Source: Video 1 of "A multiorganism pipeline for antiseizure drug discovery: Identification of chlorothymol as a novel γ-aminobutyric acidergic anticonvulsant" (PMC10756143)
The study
The authors screen compounds in zebrafish, then test one of them, chlorothymol, in the nematode Caenorhabditis elegans, in mouse and human brain slices, and in mouse seizure models.

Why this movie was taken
Videos S1 and S2 are cited together for the liquid-based C. elegans seizure assay. Seizure-prone unc-49(e407) mutant worms are pre-incubated for 15 minutes with or without chlorothymol (150 µmol/L is the dose discussed), then treated for 15 minutes with the convulsant pentylenetetrazol (PTZ, 50 mmol/L). Head-bobbing convulsions are then counted over 30 seconds, and paralysis is also assessed. The caption says only "Video 1", so the condition is unsure: it may be the PTZ-only control, with Video S2 the chlorothymol-treated worm, but this is a guess from file order. One worm is filmed by transmitted light in a single panel; there is no fluorescent marker. No clock or scale bar is visible in the two frames seen, and the frame interval is not stated.

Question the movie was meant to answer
How do the worm's head and body move under this treatment, and are there convulsions or paralysis?

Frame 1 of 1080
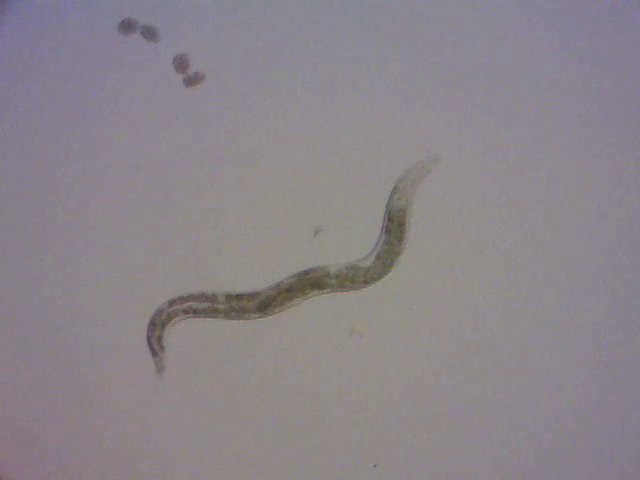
This is a single C. elegans, probably an adult: it lies near four oval bodies that look like eggs, each about three-quarters as long as the worm is wide. Normally, cholinergic motor neurons contract body-wall muscle on one side while GABA neurons relax the opposite side through the UNC-49 GABA-A receptor, and alternating these produces bends. The head has its own muscle control, where GABA from the RME neurons limits how far it swings. An unc-49(e407) mutant lacks this muscle inhibition, so its two sides can contract together. In other work, PTZ, a GABA-A antagonist, makes such mutants bob their heads while the rear is paralysed; a bob there is an extension and retraction of the pharyngeal region along the body axis, not a sideways swing (PMC6200019). As UNC-49 is already impaired, PTZ probably acts through additional targets. The assay asks whether convulsions or paralysis follow, and whether chlorothymol, if this worm received it, reduces them.

The body now holds shallow, alternating bends with a sharper hook near the tail, so muscle tone still differs between the two sides and the worm is not obviously shortened by full co-contraction. The clear, tapering end is probably the head, where the pharynx lies ahead of the dark, granule-filled intestine. One posture cannot separate active bending from a paralysed worm holding its shape; repeated in-and-out movement of the pharynx against the gut, and bends that travel, will be the tests.

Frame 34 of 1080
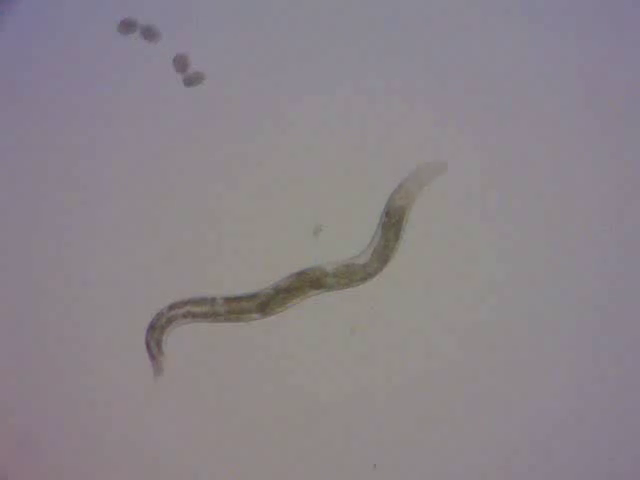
The worm is still able to move its front end: the head and neck slowly change angle while the rest of the body nearly holds its posture. The bend behind the head opens and the head tip turns further to one side, mostly early in the interval, with a smaller further turn at the end. The eggs stay put, so drift of the whole field does not explain this; muscle on the two sides of the neck has probably shifted its balance of contraction. This argues against complete paralysis of the head.

The trunk bends and tail hook barely shift and do not travel along the body, so no swimming wave is running. Healthy worms in liquid normally thrash about twice a second; if this is ordinary video speed, about a second has passed, and the trunk is unusually quiet. Neither repeated head reversals nor marked shortening appears, so this slow turn does not yet qualify as a convulsive bob.

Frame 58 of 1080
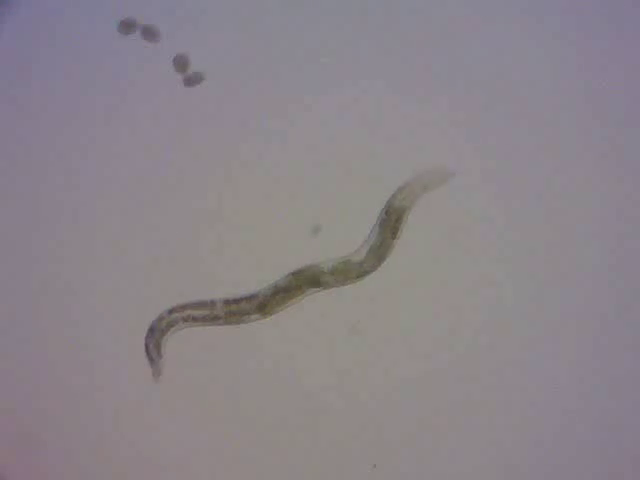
The worm's motor circuit is still passing bending along the body, very slowly. The head keeps turning the same way as before without reversing, and the bends of the neck, front trunk and rear trunk slide slightly tailward, by only about a tenth of a body width here and roughly a quarter since the movie began. The pale gap in the gut region stays almost in place, so the body is reshaping with little net travel. The shift is far too slow for swimming, but it builds up steadily in the same direction at several bends.

In other work, cholinergic motor neurons sense bending in the segment ahead and pass it backward, a wave that normally drives forward swimming. Mutants lacking GABA transmission, including unc-49, still alternate their muscles during slow undulation but struggle with rapid undulation (PMC7986531), so weak, sluggish propagation fits this genotype; PTZ may slow it further. The front trunk bend is losing depth while the neck bend keeps its depth, so unequal relaxation could mimic part of the shift. Full paralysis is now less likely. The pharynx may draw back toward the gut once by about a tenth of a body width, too little to call a bob.

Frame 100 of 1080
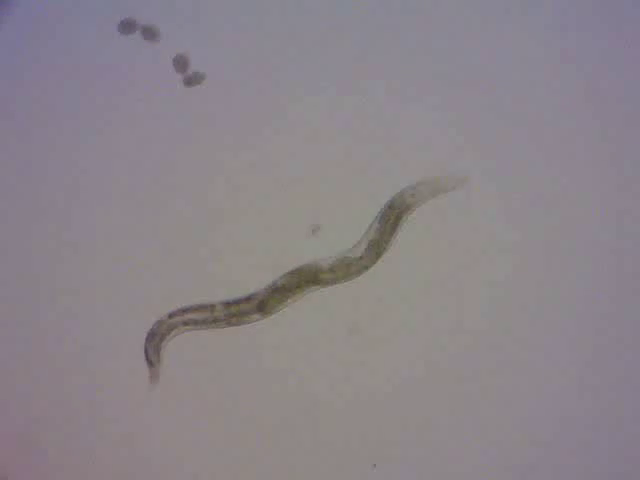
The worm's front trunk muscle is easing its hold while the neck bend keeps its strength and creeps tailward, so slow motor drive and relaxation are running side by side. The front trunk bend loses about a fifth of its depth. The neck bend stays near 40 degrees yet moves back by about a third of a body width, and the front and rear trunk bends move back too. Pure recoil should weaken the neck bend rather than relocate it, so weak cholinergic drive passing from segment to segment is likely. The two ends move apart because the body is straighter; measured along its midline, the worm is no longer than before, so this is not true extension.

The head reaches out mostly early, then keeps turning slowly the same way without reversing. The clear pharyngeal region also seems to draw back slightly toward the gut and out again once or twice, by about a tenth of a body width, but the changing neck bend makes this uncertain. The tail hook persists. If 1080 frames span about the 30-second count, healthy worms would have thrashed two or three times here; this is a very slow, weak wave rather than swimming or complete paralysis.

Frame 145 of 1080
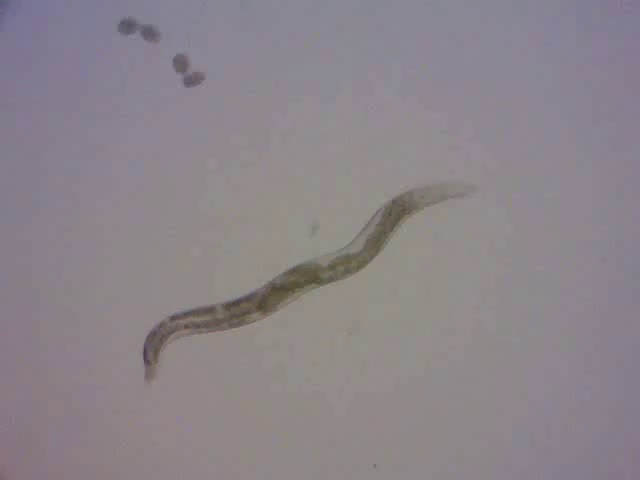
The worm is still easing out of its front trunk bend, while the bend at the neck moves slowly tailward without weakening. The front bend loses about a quarter of its remaining depth, and the two ends creep apart, the head by a fraction of a body width and the tail tip by less. The neck bend holds near 40 degrees as it shifts back by about a quarter of a body width; the rear trunk bend shifts by a similar amount. Muscle on the inner side of the front bend is probably losing tension, so that the pressurised body and elastic cuticle recoil, while weak cholinergic drive keeps the neck bend going and passes it back.

The head tips slightly the same way as before in a small, quicker step. At that moment the worm's outline shortens by about 2% and then recovers, with the pharyngeal region drawing toward the gut. This may be a small bob, although a tilt of the head tip out of focus could do the same. The tail hook opens only a little. The tailward shift of several bends at once argues against a flaccid worm that merely straightens. At the assumed speed, about four seconds have passed.

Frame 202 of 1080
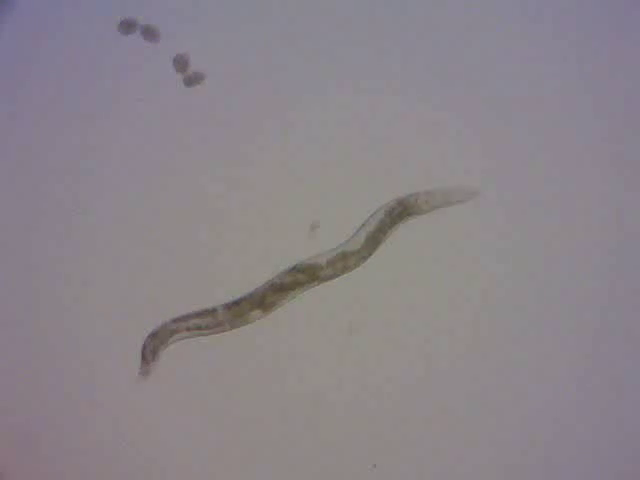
The worm's slow bending pattern keeps sliding tailward while it fades. The neck bend moves back by about a third of a body width with little loss of depth, and the rear trunk bend moves by about a quarter of a width. The front trunk bend and the tail hook each lose about a quarter of their depth. The head has nearly stopped extending; its tip dips slightly the same way as before without reversing. The eggs do not move, so the worm itself is changing shape.

A bend that relocates without weakening needs drive as well as recoil, so a weak cholinergic wave probably still runs from the neck, while muscle nearer the tail gives up tension. The gut is drifting to one side of the front trunk, leaving a widening clear strip, which suggests a slow roll about the long axis.

Twice in this stretch the pharynx draws toward the gut by about a tenth of a body width and slides out again, roughly 0.8 seconds apart at the assumed speed. If real, these are small axial head bobs, though they are near the limit of what the focus allows. Near-complete paralysis does not fit.

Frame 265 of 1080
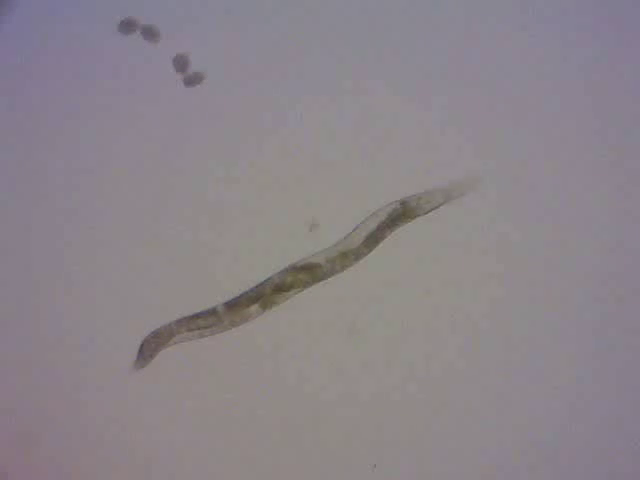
The worm's neck muscles have shifted their balance again: the head turns back the other way for the first time, as the tail hook opens. The head first dips a trace further, then swings slowly back until it nearly lines up with the front trunk, halving the neck bend. The muscle that held this bend may be letting go, or the opposing muscle may be contracting. The remaining bends still creep slightly tailward as they fade, so the slow wave is dying out rather than being replaced.

The tail hook loses nearly half its depth while the trunk bends flatten. The clear strip beside the front gut widens further, consistent with a continuing slow roll.

Near the start of the head's return, the pharynx moves toward the gut by about a fifth of a body width, the clearest axial retraction so far, and then slides out over roughly half a second at the assumed speed. A smaller one precedes it. This in-and-out movement along the body axis is the form a head bob takes in this assay, so weak convulsive activity of the head is now plausible. The sideways return itself, taking about a second, is too slow to count.

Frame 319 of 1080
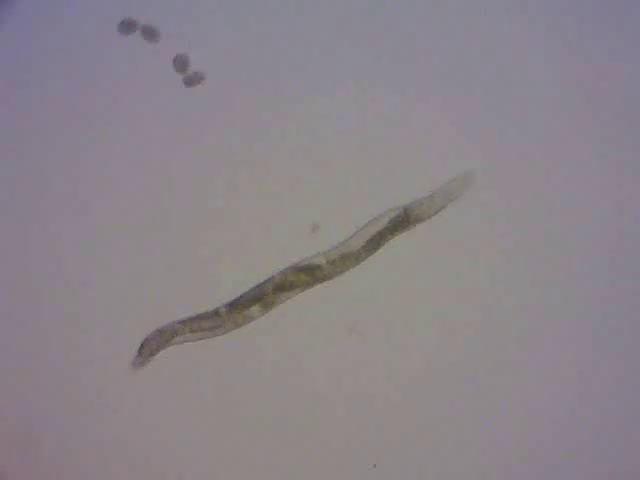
The worm's motor circuit changes state across the whole body twice: it straightens in a quick step, stays almost straight for about a second at the assumed speed, then snaps back into bends. The tail hook and trunk bends lose most of their remaining depth within about a quarter of a second. At the end, the hook, rear, middle and front trunk bends all reappear between one video picture and the next, about a tenth of a second, because the picture is renewed only every third frame. They return to about their depth before the straightening, near their old positions, and the neck then unbends toward the opposite side.

Relaxing tissue cannot re-create bends, so muscle on alternating sides must be pulling unequally again. Two accounts fit. A burst may have reached many segments almost at once, as in a convulsive jerk. Alternatively, both sides may have contracted together to hold the worm stiff and straight, and the older bends returned when this ended. The straight body measures about 3% shorter along its midline than at the start and slightly wider, favouring some co-contraction, as expected without UNC-49; a body roll and tilted tips weaken that.

The pharynx also makes small retractions around the straightening and just before the jerk.

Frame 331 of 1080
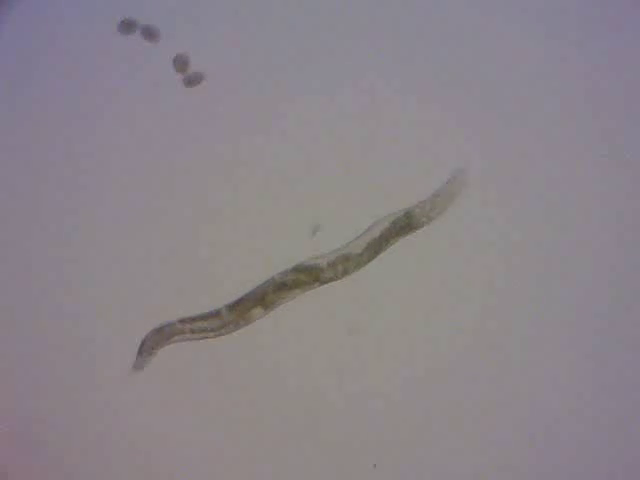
The worm's motor drive outlasts the jerk: every bend deepens where it stands, so muscles are adding tension rather than letting go. The tail hook and the rear, middle and front trunk bends all deepen by about a quarter to a third, and the head swings further to its new side. A loose particle changes appearance at one of these moments, so a video refresh may make a gradual movement look sudden.

The bends deepen together without sliding along the body, which fits near-simultaneous activation of many segments better than propagated swimming. Without UNC-49, neither side is actively relaxed, so an acquired bend may be slow to clear.

The ends draw together only slightly, which the added curvature explains without further whole-body co-contraction. The head neither swings back nor clearly draws in during this third of a second at the assumed speed, so the jerk's after-effect is a build-up of bending rather than a bob.

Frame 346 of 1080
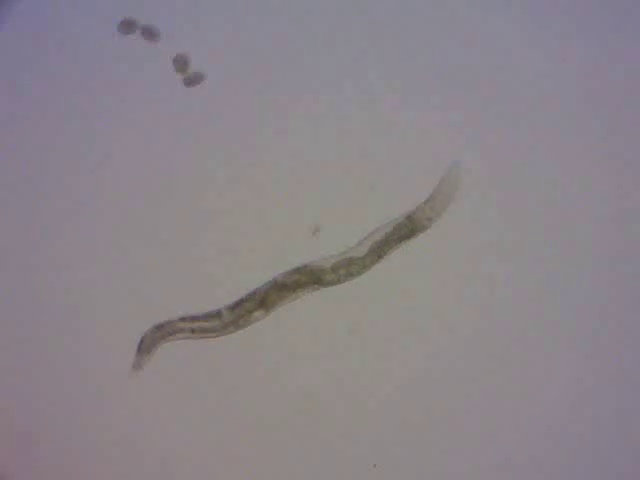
The worm's front muscles keep tightening the bend they began at the jerk, while the rear adds only a little. The head swings further the same way by roughly a quarter of a body width at the tip, partly in one quick step, and the neck bend more than doubles. Muscle on the inner side of this bend has probably contracted more, with the front trunk bowing slightly the opposite way in reaction. The step may look sharper than it was because of video refresh.

The tail hook deepens slightly and the rear trunk bend barely changes, so the strong drive has narrowed toward the front. The gut moves back toward the middle of the front trunk and the clear strip beside it narrows, which could mean that a slight body roll is reversing.

Early in this stretch the pharynx also draws toward the gut by about a tenth of a body width before sliding out, possibly a small bob. No wave reaches the rear, and over about 0.4 seconds at the assumed speed the head does not swing back: mostly, this is a prolonged one-sided contraction.

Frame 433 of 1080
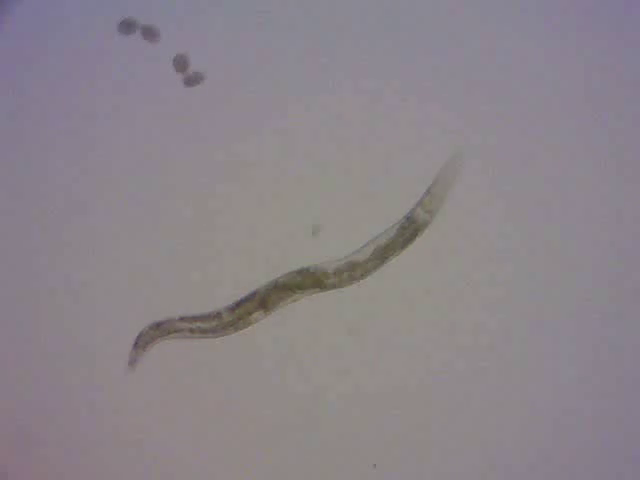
The worm's front bend spreads from the neck into the front trunk, and against this slow change the head makes one brief retraction. The head's tip straightens and reaches outward by nearly half a body width, mostly early, as the front trunk settles into one broad, smooth arc bowing further to the same side as before. Passive recoil alone should flatten the trunk, so a weak tailward spread of muscle contraction is likely. Cholinergic motor neurons that sense bending in the segment ahead could drive this, but the bend does not continue into the rear. The worm's midline lengthens by about 3%, so any co-contraction around the jerk is easing.

About 1.1 seconds into this stretch at the assumed speed, the pharynx moves back against the gut by about a sixth of a body width in roughly a quarter of a second, closing the pale gap between them, and then slides forward again. The front of the gut hardly moves along the trunk, so the head is drawing in along the body axis. This is the form of a head bob, though small; a slight tilt may add to it.

The tail hook persists. Weak front activity with a nearly fixed rear fits PTZ-affected unc-49 worms in other work (PMC6200019), but one such retraction here is not a series.

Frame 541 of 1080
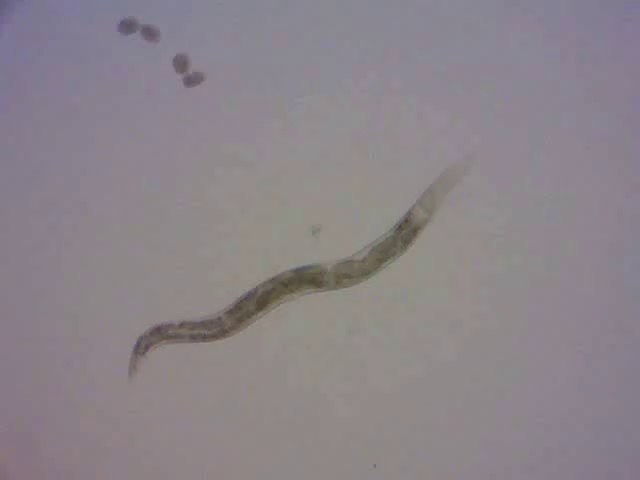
The worm slowly releases the head bend left by the jerk, but its trunk bends deepen, so tension is being redistributed rather than simply lost. The head eases back toward its earlier side and curves slightly the other way at its tip. Meanwhile the mid-trunk bend deepens by more than half and the tail hook by about a sixth. Falling tension in the neck muscle could explain the head's return; deepening elsewhere needs weak drive to muscle in the middle and rear, or unequal relaxation of its two sides.

The gut moves back toward the centre of the front trunk, the clear strip beside it narrows by more than half, and the mid-body gap becomes a pale band right across the gut. Several changes together fit a roll about the long axis better than gut contents moving alone.

The pharynx draws back sharply against the gut once, by about a sixth of a body width, and slides forward over about a third of a second at the assumed speed, repeating the earlier small in-and-out movement. About three seconds pass without another whole-body jerk, so convulsive activity appears as isolated small head retractions over slow postural change.

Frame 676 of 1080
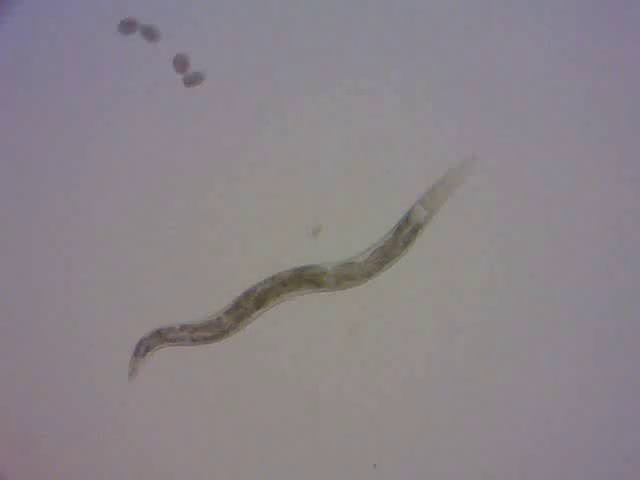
The worm's trunk and tail have gone almost still, while its head still makes occasional small retractions. The trunk bends and tail hook stay within a small fraction of a body width of where they were, with at most slight deepening of the mid-trunk bend. Twice, near the start and about three seconds later at the assumed speed, the pharynx draws back against the gut by about a sixth of a body width within roughly a quarter of a second, then slides forward more slowly. The front of the gut stays put and the outline shortens by about 2%, so this is mainly movement along the body axis; a small tilt may contribute.

A quick pull and slower return suggests brief contraction of head or neck muscle on several sides at once, followed by recoil. Without UNC-49 to relax opposing muscle, such co-contraction is expected, and this is the kind of movement scored as a head bob. Ordinary pharyngeal pumping should not move the whole pharynx against the gut.

A healthy worm would thrash about seven times in this span. The nearly fixed rear with intermittent head activity resembles the PTZ phenotype of unc-49 worms in other work (PMC6200019), although residual tone or slack tissue could both hold the posture.

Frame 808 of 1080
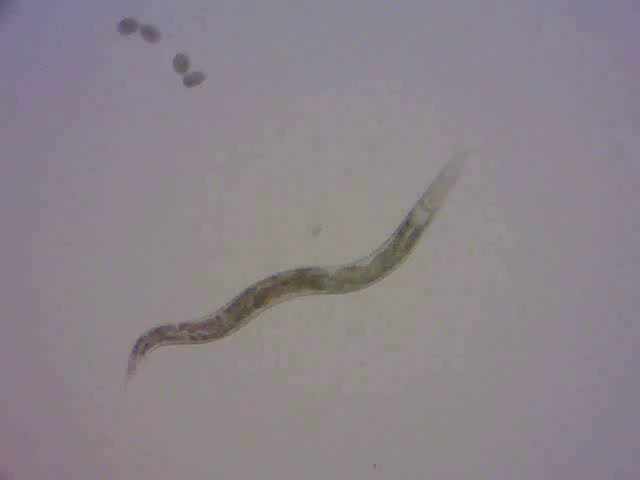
The worm's head now convulses in a short series while its neck muscle slowly shifts balance. In the second half of this stretch, the pharynx draws back toward the gut three times, about 0.8 seconds apart at the assumed speed. The first two pulls cover about a sixth of a body width and the third is smaller; each is quicker going in than coming out. The front of the gut does not move with them, so neither drift nor a sideways turn explains them, though small tilts of the head may contribute. This matches the in-and-out head bob used as the convulsion score, and three in a row is the threshold for calling a worm convulsing in other work (PMC6200019). The movements here are small, so a human scorer might not count them all.

Over the same time the head gradually turns back toward the side it took at the jerk, by roughly a third of a body width at the tip, and the front trunk bend deepens slightly. Recoil should flatten this bend, so weak cholinergic drive along its inner side is likely.

The rear trunk bend and tail hook hardly change, and no swimming wave reaches them. Activity is confined to the front.

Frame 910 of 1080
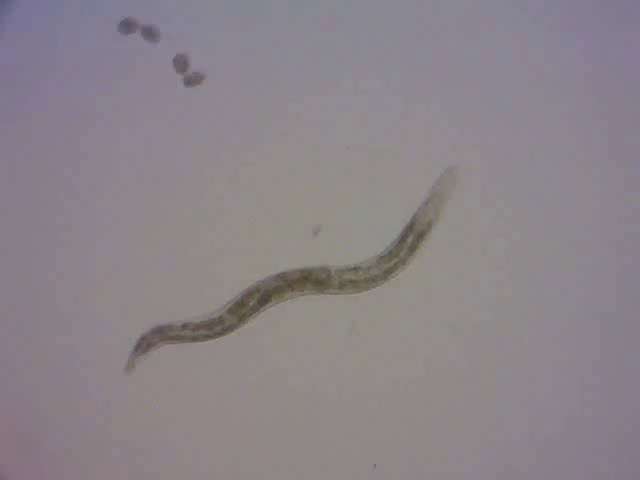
The worm draws its head in repeatedly, ending with the strongest pull so far, while the tail hook relaxes. The pharynx retracts once early, by about an eighth of a body width, then in two late steps that together bring it in by roughly a third of a body width against the gut. The head turns slightly toward the inner side of the front bend as it comes in. Brief co-contraction of head and neck muscle, expected without UNC-49 to relax opposing sides, would produce this. The outline shortens by about 4%.

The trunk does not share in it: landmarks along the gut keep their spacing and body width does not rise, so whole-body co-contraction is unlikely. The tail tip moves inward by about a quarter of a body width because the hook opens by about a quarter. The front bend deepens modestly, which can account for only part of the shorter outline.

Late on, the gut spreads across the front trunk as the clear strip beside it almost vanishes, so the body is probably rolling slightly, and a tilted head may exaggerate the last pull. With these retractions the front continues to convulse weakly, and no swimming wave appears.

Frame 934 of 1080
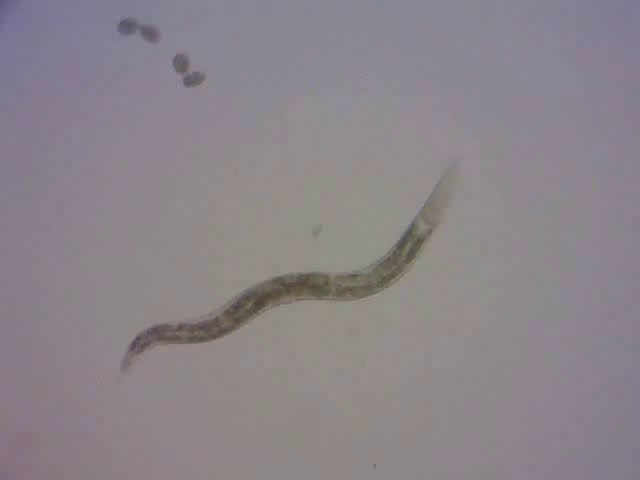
The worm's head completes the outward half of a bob: the pharynx slides forward from the gut by roughly a quarter to a third of a body width, undoing most of the last retraction, while the front muscles deepen the front trunk bend. The pale gap between pharynx and gut reopens and sharpens as this happens. The return is slower than the pull, which fits a brief contraction released into elastic recoil of the head. The tail tip eases outward slightly.

The front bend deepens by about a sixth at the same time, and the head tip turns slightly inward. Recoil would flatten the bend, so weak cholinergic drive to muscle on its inner side is probable and continues independently of the bob.

The clear strip on the inner side of the front trunk widens a little, suggesting that the small roll is beginning to reverse, and a tip tilting back into focus may add to the apparent reach. Over about 0.7 seconds at the assumed speed no new retraction and no travelling wave appears.

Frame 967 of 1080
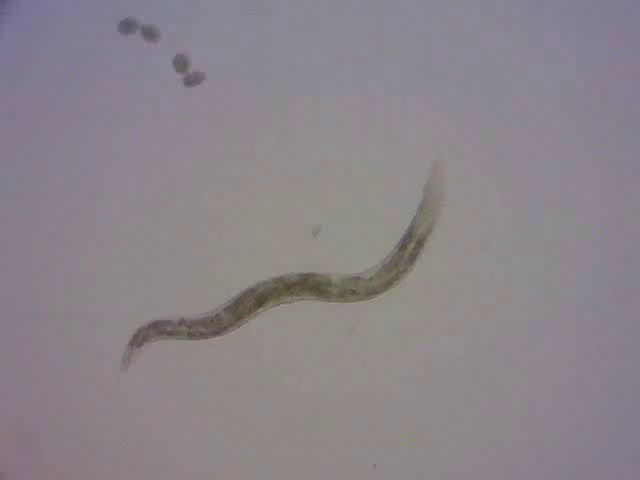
The worm's front muscles tighten the bend again at the neck, and the head then pulls in sharply along its axis. The head tip swings toward the inner side by about three quarters of a body width, mostly in the last third of a second at the assumed speed, and the front bend deepens by about a fifth. In the final tenth to fifth of a second, the pharynx jumps back against the gut by about a third of a body width and the pale gap between them closes. This is among the largest retractions seen and looks like a head bob superimposed on a turn.

Contraction on the inner side, probably driven by cholinergic neurons, explains the turn better than recoil, which would open the bend. The axial pull needs muscle on more than one side, so brief co-contraction in the head and neck is probable, as expected where UNC-49 cannot relax the opposing muscle. The steepening neck and a slight tilt may exaggerate its size.

The tail hook sharpens a little, but the mid-body and rear bends stay put, so no swimming wave links the two ends. The active front and fixed rear persist.

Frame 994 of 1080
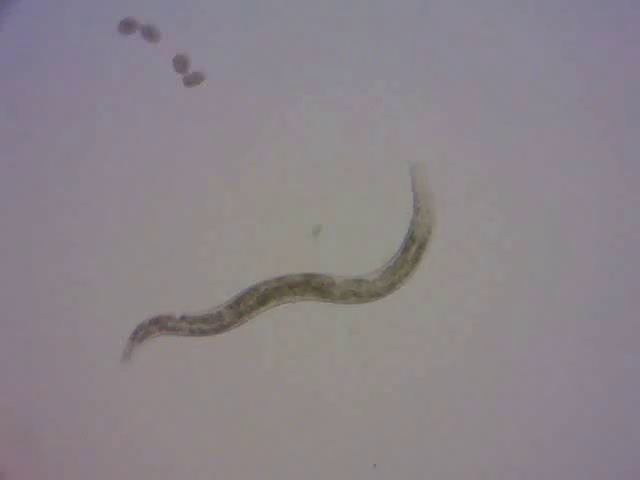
The worm's front muscles keep contracting along the inner side of the neck, adding to the previous turn without letting go, while the head slides out from its last retraction. The head tip sweeps inward by nearly another body width at a fairly even pace, and the neck joins the front trunk bend in one deeper, C-shaped curve. Recoil would open this curve, so sustained cholinergic drive is likely.

Over the first third of a second at the assumed speed the pharynx moves forward again and the gap ahead of the gut reopens; a smaller retraction follows. The head is therefore still making small axial movements during a prolonged one-sided turn, and the two can be told apart because the turn does not reverse while the pharynx goes in and out.

The tail hook becomes slightly rounder and the rear trunk lifts by about a quarter of a body width, while the mid-body bend stays put. The lift could be a passive counter-movement to the head's swing. No travelling wave links the ends, so this is strong but local front activity, arguing against paralysis of the front.

